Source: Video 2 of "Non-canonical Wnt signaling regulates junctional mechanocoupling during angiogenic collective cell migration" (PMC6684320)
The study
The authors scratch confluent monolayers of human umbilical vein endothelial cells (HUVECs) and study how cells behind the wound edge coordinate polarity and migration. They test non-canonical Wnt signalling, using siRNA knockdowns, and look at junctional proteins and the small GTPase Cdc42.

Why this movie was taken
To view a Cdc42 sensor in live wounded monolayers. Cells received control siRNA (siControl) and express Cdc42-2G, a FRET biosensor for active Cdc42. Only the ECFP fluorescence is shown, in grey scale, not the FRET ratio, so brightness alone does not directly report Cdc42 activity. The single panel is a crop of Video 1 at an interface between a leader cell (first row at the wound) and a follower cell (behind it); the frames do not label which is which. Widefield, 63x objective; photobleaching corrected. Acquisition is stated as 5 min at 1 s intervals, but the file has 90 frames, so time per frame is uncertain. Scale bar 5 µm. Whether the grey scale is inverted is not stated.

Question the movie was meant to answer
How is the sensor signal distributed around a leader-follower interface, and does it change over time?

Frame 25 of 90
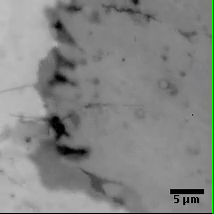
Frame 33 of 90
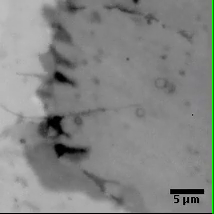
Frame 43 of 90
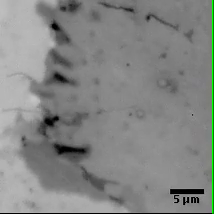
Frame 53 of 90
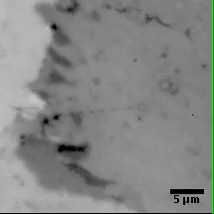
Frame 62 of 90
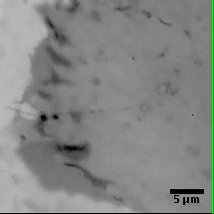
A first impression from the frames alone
The outer process, node, beads and inner thread lie on one axis and may be a single structure crossing the contact. Seen: at frames 28-36 the process outside the margin and the thread inside meet at the outer node to form one nearly continuous line. When the node shrinks, its two beads lie close to this line, and the small ring sits near the thread's inner end for tens of frames. The notes treat these as separate objects. Established: migrating HUVECs form engulfed cadherin fingers, in which membrane extends from the rear of a leader into a follower. Inference: the thread could be the engulfed part of such a finger or of a leader's retraction fibre, with beads as swellings and the ring as a possible scission product. A filopodium with a long inner root, or a tubule meeting it by chance, would look similar.

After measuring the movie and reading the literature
Outer process and inner thread probably separate
At one contact between two blood-vessel lining cells, a hair-like process outside one cell and a thin thread inside it come to end at the same spot, but they meet at an angle and missed each other earlier, so they are more likely two structures than one, although one movie cannot settle it.

What cannot be settled comes first. Whose membrane each part is, and at what height it lies, cannot be tested in one donor channel; the movement test is inconclusive; and there is one contact, in one cell, with no independent repeat.

In Video 2 a sensor-bright follower overlaps a dimmer leader, with the wound at lower left of the parent field. The first reader suggested that a process outside the follower, the node with its beads, an inner thread and a small ring form one structure crossing the contact.

The parts are real. The thread is about 12 µm long and well above the same search in a neighbouring strip. Drift is negligible, though 18 of 90 frames are repeats. From frame 32 thread and process point to the same place on the margin, within 3 px in 7 of 10 unique frames between 28 and 40. The picture that prompted the idea is genuine.

The single axis is not. Before joining, the two lines miss by 1.7-2.3 µm in 7 of 7 unique frames. In frames 28-40, 0 of 10 are aligned in both position and angle, and the median kink is about 18 degrees. The thread is clear in frame 1, while a long process is clear only from about frames 18-21. A ring is also seen from frame 1, so it was not made by this joining.

Several results go the other way. The kink is only 2-3 degrees in frames 30-31. A short stub sits at the margin from frame 1, so a precursor may have been hidden. The tip of the process has weak shared movement with the thread (up to 0.32), and process tracking did not correlate with itself over 12 px, so absence of shared movement proves nothing.

The best account, at about 0.70, is two structures converging on one node: probably a follower filopodium over the leader, and an older line in the follower whose outer end moves onto the node. A filopodium with a bent inner root is next (0.17); one leader-derived structure is least likely (0.08). What the thread is remains unknown.

The source paper does not discuss it in the passages read; Figure 9L shows the thread and a ring unmarked. The nearest opened paper, PMC13404086, describes engulfed double-membrane junction tubes between leaders and followers, so even a finger here would be ordinary. Two-colour membranes with VE-cadherin in 3D would decide ownership.

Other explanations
A. The thread alone is an engulfed leader cadherin finger (about 0.3; compatible with two structures). For: leader-follower contact, runs inward from the margin, steadier inner end. Against: thin and about 12 µm long; no VE-cadherin label. Untested.
B. One leader-derived finger or retraction fibre runs from outside through the node into the follower (about 0.08). For: common node, beads near the axis. Against: earlier miss in 7 of 7 frames, angle, free bending and sweeping tip of the process over the leader.
C. One follower filopodium with a long inner root (about 0.17). For: common node from frame 28, small kink in frames 30-31, marginal stub from frame 1. Against: the thread's outer end started 1.7-2.3 µm away; opposite tilts in the 6 unique frames fitted from 33 to 40 (process +7.7 to +13.3 deg, thread -8.0 to -9.0 deg), whereas a straight rod would share one tilt.
D. Ring as product of this joining: not supported, since a ring is seen by eye from frame 1; an earlier origin from the thread is not excluded.
E. Artefact: drift and repeats do not make the thread; compression and display scaling limit fine detail. Remaining probability about 0.05 for other accounts.

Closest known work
Nearest, PMC13404086 (passages opened): asymmetric adherens junctions (cadherin fingers) are double-membrane tubes of leader membrane wrapped by the follower, with ring-shaped budding profiles at trailing ends. Same: place, line shape, possible tube. Different: VE-cadherin and volume EM; nanoscale necks, not a micrometre ring; no outer process lined up with a finger in the passages read.
PMC8110786 (opened): tubular PACSIN2/EHD4/MICAL-L1 compartment at trailing ends. Different: no outer process or Cdc42 sensor.
PMC4947187 (opened): pacsin2 at invaginating trailing ends of moving junctions. Different: labelled junction proteins.
PMC3946293 (opened): VE-cadherin trans-endocytosis. Different: two-colour neighbour-derived vesicles.
Hayer et al. 2016 (PMC6159904) could not be opened; known here only through PMC13404086 and PMC8110786.
Left as new: only that, at one contact, a process and an inner thread converge on one node. No new structure is established.

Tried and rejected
Path tracing of the outer process was contaminated by the node edge; its process values and correlations were not used. A Hessian version failed to run. Robust line fits replaced it. Ridge-tracking correlations were first read as independent movement; withdrawn, because the process failed to correlate with itself over 12 px (0.10) and the tip gave up to 0.32 with the thread. A rigid lever about the node was rejected: thread travel shrinks with distance from the node and tilts are opposite. The kymograph was saturated. Video 3's overlay could not resolve activity on the thread. Integrated brightness of process and thread, needed for ownership, was not measured; no calls remained.

